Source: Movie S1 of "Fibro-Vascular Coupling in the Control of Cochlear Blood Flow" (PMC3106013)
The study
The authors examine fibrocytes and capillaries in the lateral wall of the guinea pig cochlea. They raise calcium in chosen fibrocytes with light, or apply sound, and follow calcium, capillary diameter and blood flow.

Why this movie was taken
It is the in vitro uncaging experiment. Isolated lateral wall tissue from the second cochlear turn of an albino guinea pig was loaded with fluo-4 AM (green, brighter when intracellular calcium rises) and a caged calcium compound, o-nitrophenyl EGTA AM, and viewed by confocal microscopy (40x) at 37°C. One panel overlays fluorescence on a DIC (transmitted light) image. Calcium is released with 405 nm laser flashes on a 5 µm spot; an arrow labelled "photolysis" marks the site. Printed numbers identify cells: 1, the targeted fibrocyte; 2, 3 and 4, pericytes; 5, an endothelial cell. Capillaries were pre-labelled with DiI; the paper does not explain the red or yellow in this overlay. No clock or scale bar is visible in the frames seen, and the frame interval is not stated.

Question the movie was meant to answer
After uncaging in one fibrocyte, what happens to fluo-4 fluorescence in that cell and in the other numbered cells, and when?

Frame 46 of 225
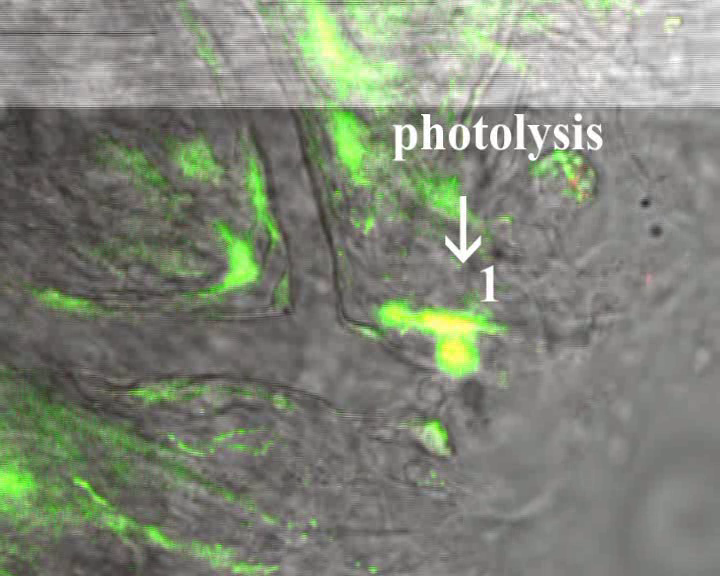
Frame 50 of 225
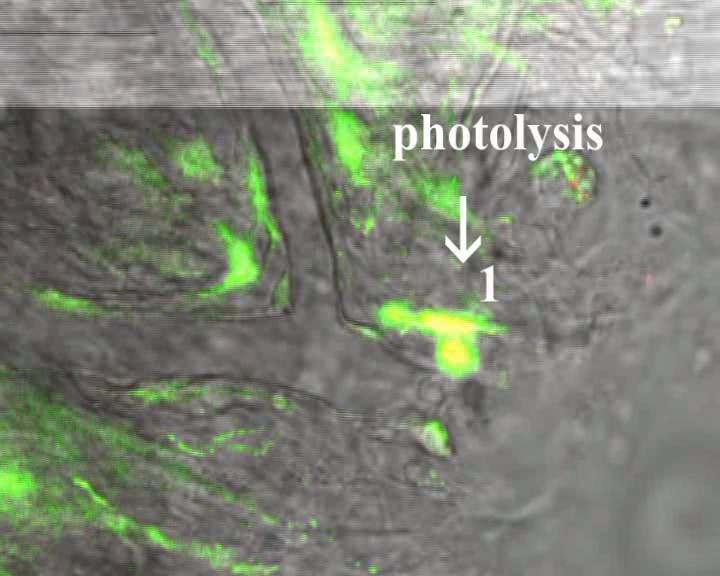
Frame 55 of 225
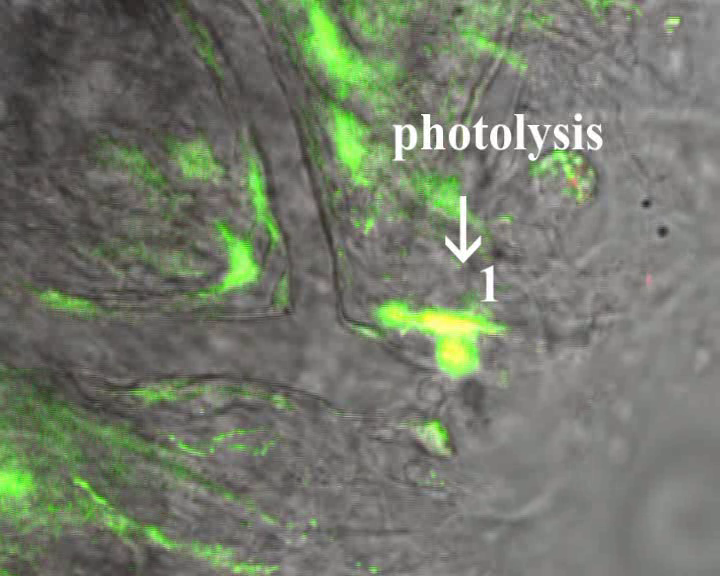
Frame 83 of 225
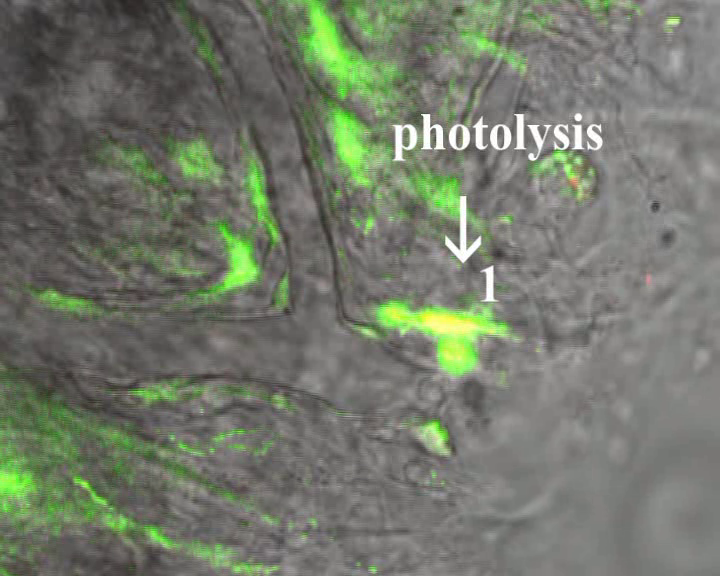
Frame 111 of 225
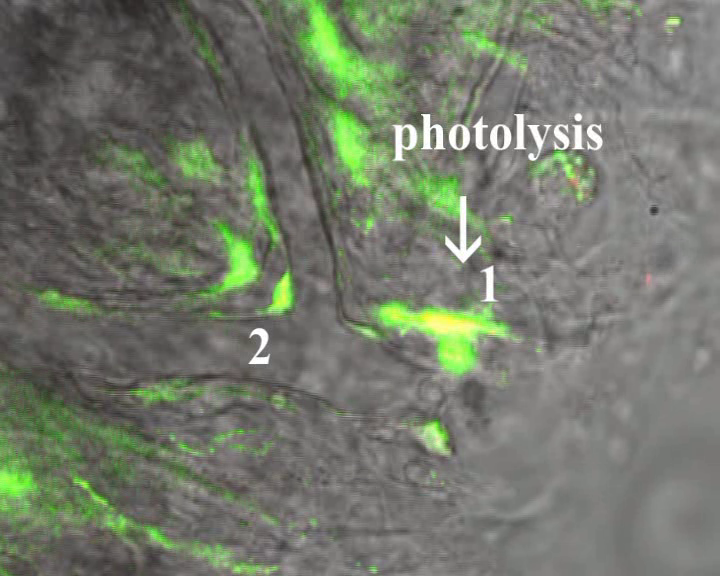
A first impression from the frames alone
The pericyte closest to the uncaged fibrocyte gives its main calcium response after two more distant pericytes. Seen: after fibrocyte 1 rises at 46, pericyte 2 across the lumen climbs at about 100 and pericyte 3 on the opposite wall steps up at 118. Pericyte 4, almost touching the source, makes its large step only at 145, after a small creep from about 118. Inference: a single front spreading outward through the matrix does not predict this order. A relay along the vessel wall, different thresholds or receptors, a contact network that reaches pericyte 2 first, or unrelated spontaneous events could do so. One trial cannot separate these.

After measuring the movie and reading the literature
Nearest pericyte peaks after more distant pericytes
In one trial, after calcium was released in one cochlear fibrocyte, the vessel-wall cell closest to it gave its large calcium rise after three farther cells, though it may have begun a small rise first, and the paper already plots this sequence.

First, the limits: this is one uncaging with four labelled vascular cells and no second movie. Repeats, blockers and raw data, which any causal claim needs, do not exist here. The rank test on four cells gives p = 0.17, so the order could be chance.

When calcium was released in a fibrocyte beside a branching capillary, four vascular cells brightened in turn. The reader noted that pericyte 4, nearest the source, gave its large rise after more distant pericytes. That is right. Half-rise falls at image 11.6 for pericyte 2, 13.5 for 3, 16.4 for cell 5 and about 16.7 for 4, at edge distances of about 100, 208, 98 and 22 pixels. The movie is 25 images each held nine frames, and the tissue did not move.

The claim about first onset does not hold firmly. The whole of cell 4 departs from baseline at the flash. Its far part, clear of glare, departs at image 14 with one threshold and at image 9 with a lower one; cell 2 departs at image 11. Glare and a pre-flash trend account for some of this. The authors' own trace for region 4 leaves baseline with the fibrocyte, ramps while the fibrocyte fades and steps at about 33 s. That comes close to the reader's refuting condition.

Cells 4 and 5 jump together, with a faint strip lighting across the lumen in the same image. They may be one wrapping cell or two coupled ones (inference); Fig. S5 shows pericytes wrapping such branches. Then there are only three events, and nearest-last has a one in three chance.

The best account is that each cell fires after its own delay, set by threshold, sensitivity or contact. A relay is a serious rival: as 2 peaks, a patch of wall to its left flashes and 3 fires one image later, though no rise runs along the wall from 3 to 5. Unrelated firing is less likely, since no comparable jumps occur outside the labelled cells beyond the flash steps, but the baseline is only five images. A uniform-threshold radial front does not predict the large steps; a front meeting unequal thresholds is not excluded.

The sequence is already published: caption and legend list it, Fig. 2A shows the positions, and Fig. 2B plots the traces. Only the mismatch with distance goes unremarked in what I read. In retina, remote vascular muscle cells rise faster than pericytes next to the stimulus. The finding is partly real, ordinary, and rests on one trial.

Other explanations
(a) Relay through vascular cells, about 25%. For, found on rechecking: as 2 peaks (image 13) a patch of wall on its left at about (222,313) flashes 1 to 47, and 3 fires in the next image; a very weak band (about 9 units) crosses the lumen from there to 3 at image 14. Strips across the lumen may be out-of-focus processes (inference). Against: the wall between 2 and that patch reaches only 8 at (242,312); no rise travels along the lower wall from 3 to 5 (under 8 units at x = 234-287 throughout).
(b) Rises in 2 or 3 not caused by the flash, about 15%. For: only five pre-flash images, cell 2 drifts 24 to 30 before the flash, and 2 and 3 show later bumps. Against: no block outside the labelled cells and masked text jumps by over 40 in any image step, and almost none by over 30, except at the flash on/off steps, which I attribute to the bright band; labelled cells show no pre-flash jump over 30.
(c) True first onset is nearest-first and only the large phase is late, about 13% as the whole story. For: Fig. 2B region 4 leaves baseline with region 1; whole-ROI onset at image 6; far part at image 9 with the low threshold. Against: the far part has no step at the flash (0.2) and crosses 5 units only at image 14. A front reaching 4 first, with unequal thresholds, is therefore not excluded.
(d) Display, codec or splice artefact for the large steps, under 2%: the published traces show the same order and there is no drift.
If 4 and 5 are one unit there are three events, and nearest-last has chance 1/3.

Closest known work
PMC3106013 (source, opened): the same trial; sequence stated and plotted. Left as new: only the remark that the order does not follow distance.
PMC7296038 (opened in passages), nearest elsewhere: mouse retina; stimulating one capillary pericyte sent calcium preferentially along the feeding branch, and remote arterial smooth muscle cells rose faster than pericytes adjacent to the stimulus; a gap-junction blocker stopped the non-targeted rises (11 samples). Same: vascular calcium timing not ruled by distance. Differs: retina, electrical stimulation of a pericyte, smooth muscle against pericytes, direct test by blocker.
PMC5640625 (opened in passages): cultured astrocytes; fast proximal rises via gap junctions, slower distal ones via ATP. Differs: the near zone is faster there, which is against using it as a match.
PMC6624746 (opened in passages): beta-cell networks with heterogeneous excitability and delays; general model only.
PMC6908467 (opened in passages): review citing the source, no cell order.
PMC13345136, PMC8851476, PMC3531288: search abstracts only: pericyte projections at branches, nanotubes, endothelial waves in T structures.

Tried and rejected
Drift or focus: shift at most 0.1 px. Bleaching: reference cells nearly flat apart from one far cluster that fades 70 to 36. Repeated frames: 25 images, each held 9 frames. Saturation: up to 65% of fibrocyte 1, 34% of cell 2 and 24% of cell 4 pixels, so amplitudes are not compared. Glare: explains part of cell 4's immediate step, not its later growth. Rank test: p = 0.17 by spot or edge distance. My first report said no travelling rise is seen between 2 and 3; the strip profiles show a patch and faint band one image apart, so that statement is withdrawn and the relay raised. Flat-baseline thresholds gave cell 2 an onset as early as image 6, from its pre-flash drift, so detrended values are also given; detrending on five images is itself fragile. Slow weak late rises above the arrow are not discrete events.

